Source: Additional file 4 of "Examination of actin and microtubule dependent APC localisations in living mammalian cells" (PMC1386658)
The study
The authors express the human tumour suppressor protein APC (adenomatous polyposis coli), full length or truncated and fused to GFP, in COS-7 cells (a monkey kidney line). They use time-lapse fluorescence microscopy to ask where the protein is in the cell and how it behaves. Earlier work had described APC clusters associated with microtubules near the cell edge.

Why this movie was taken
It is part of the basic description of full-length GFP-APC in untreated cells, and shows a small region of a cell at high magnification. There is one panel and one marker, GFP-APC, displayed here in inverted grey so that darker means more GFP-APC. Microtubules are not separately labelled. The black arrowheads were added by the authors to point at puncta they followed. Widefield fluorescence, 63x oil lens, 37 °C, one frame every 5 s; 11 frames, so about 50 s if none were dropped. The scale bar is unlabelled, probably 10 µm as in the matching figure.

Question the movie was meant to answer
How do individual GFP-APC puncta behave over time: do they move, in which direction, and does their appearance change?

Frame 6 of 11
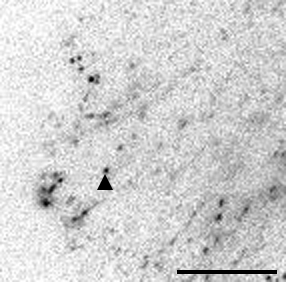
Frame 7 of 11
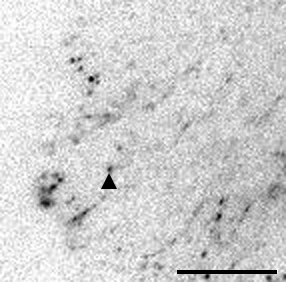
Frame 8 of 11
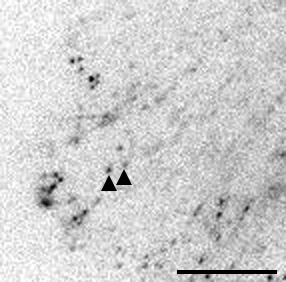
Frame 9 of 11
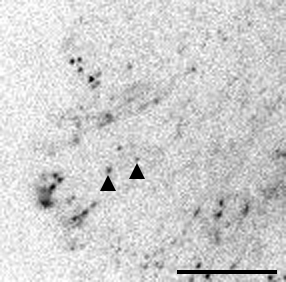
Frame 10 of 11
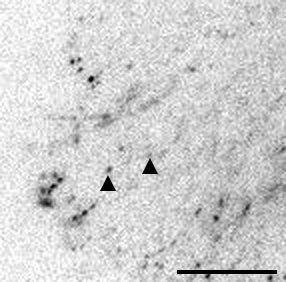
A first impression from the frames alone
A running APC assembly halts and a smaller part appears to continue alone, somewhat faster, on the same heading. Frames: the marked punctum steps inward by about 0.7-1.1 µm per 5 s until frame 6, slows in frame 7 with an inward spur, then stays put. A weaker punctum is 1.6 µm ahead in frame 8 and 3 µm ahead in frame 9, with a faint trace over 4 µm ahead in frame 10, at nearly 0.3 µm/s (assuming a 10 µm bar). Inference: the assembly holds separable units, at least one with its own motor engagement, and the larger part becomes tethered. A separate dim assembly on the same track, unseen until it passed the parent, is the main rival. The background describes clusters but not division of one during transport.

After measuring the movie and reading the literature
Moving APC spot seems to leave part behind
A spot of the protein APC moving inward from the cell edge stops and a fainter spot then continues inward, an event the paper's authors already reported as a shrinking microtubule end dropping part of its load, although a second spot nearby makes this one example less certain than they imply.

APC rides on microtubule ends near the cell margin. In this movie one GFP-APC spot runs inward, stops, and a fainter spot then appears ahead of it. This is the event the movie was published to show.

What speaks against a simple split comes first. A second spot of similar brightness is present in frames 1-5. It moves outward through the very place where the fainter spot later appears, approaches the parent, and is lost near an arrowhead at frame 6. It could have turned back and been taken for a daughter. The intensities also fail to balance: the parent loses about 700 units while the leading spot has 1758.

What supports a split is the motion. The parent moves at 0.19 µm/s until frame 6 and then halts; the leading spot in frame 8 is 2.4 px from the parent's extrapolated track. In frames 4-7 that track holds no other spot above 2.7 SD, although an injected spot of the leading spot's strength passes 4 SD in 99% of trials. Regions under the arrowhead or close to the parent were not tested. The leading spot is clear in frames 8-9 and marginal in frames 10-11. Its higher speed is not established.

Among five other movies, one gives a clear case. In Additional file 3 a mover of 2601 units becomes 1204 and 1624, while a neighbour is steady; the remnant is gone two frames later. Additional file 2 has a similar parting at the edge, but its intensities do not add up and its deposited part persists. Three movies gave no example by eye and were not measured. Splitting of a moving spot is therefore well shown once and probable, at about 65%, in the main movie.

The mechanism is untested. Microtubules are unlabelled. The authors infer shrinking ends because GFP-APC often marks the remaining distal segment, and a streak ahead of the mover in Additional file 3 agrees. Later work shows APC tracking shrinking ends. Separate motors have no positive evidence here, though speed alone does not exclude them.

The source states the finding in its text, Figure 4 M-P and the movie caption. Nothing about the event is new. The useful addition is a caution that this published example contains a second spot that could account for it, and that Additional file 3 is the stronger example.

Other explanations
1. The second, independent spot. It travels outward in frames 1-5, is lost near the parent at frame 6, and could reverse and become the leading spot: about 25%. For: seen in 5 of 5 frames, similar brightness, passes (125,164), and an arrowhead hides part of the area. It would explain the intensity imbalance. Against: it needs a reversal in the unseen frames 6-7, its path at frames 4-5 lies below the parent's track, and the frame 7 spur points from the parent.

2. Division with separate motor engagement (first reader): about 7%. For: linear movement. Against: 0.19-0.26 µm/s is below the 2-3 µm/s peaks in the text. However, the marked fast spot in Additional file 7 looks nearer 1 µm/s by eye, with pauses, so speed alone is a weaker argument than I first wrote. Not testable without inhibitors.

3. Noise or arrowhead artefact: about 3% for frames 8-9, but a real concern for frames 10-11.

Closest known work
PMC1386658 (source, opened): same event, same movie, same 'portion deposited, remainder continues' reading. Differs only in giving no intensity bookkeeping and not discussing the second spot.

PMC11617872 (opened at search-term passages): APC often tracks growing and shrinking plus ends with KIF2A in LLC-PK1 cells, and APC-short accumulates on shrinking ends in vitro. Supports the carrier mechanism; no splitting in the passages read. It cites Kita 2006 and Baumann 2022 for shrinking-end tracking; I did not open those.

PMC4895226 (opened by search terms only): kinesins and APC localisation; nothing on splitting found.

Left as new: nothing about the event itself, only a caution about this example and one intensity balance in Additional file 3.

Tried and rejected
My first statement that no other moving spot approached the parent was wrong. My first Additional file 3 remnant values for frames 9-10 (816, 446) came from a peak search that drifted towards a neighbouring fibre; the fixed-position values replace them. 'Focus change could explain the fading' is not supported in Additional file 3, where the control is steady. First injection test was underpowered (0-2 of 12) and was recalibrated. Chance estimate of 0.024 per 5-px disc at 5.5 SD is per position and ignores the authors' selection. The spot near (120,147) also fades (2860 to 834), so dimming is not special to the parent. First control coordinates were wrong. Searches did not return Kita 2006 or Mimori-Kiyosue.

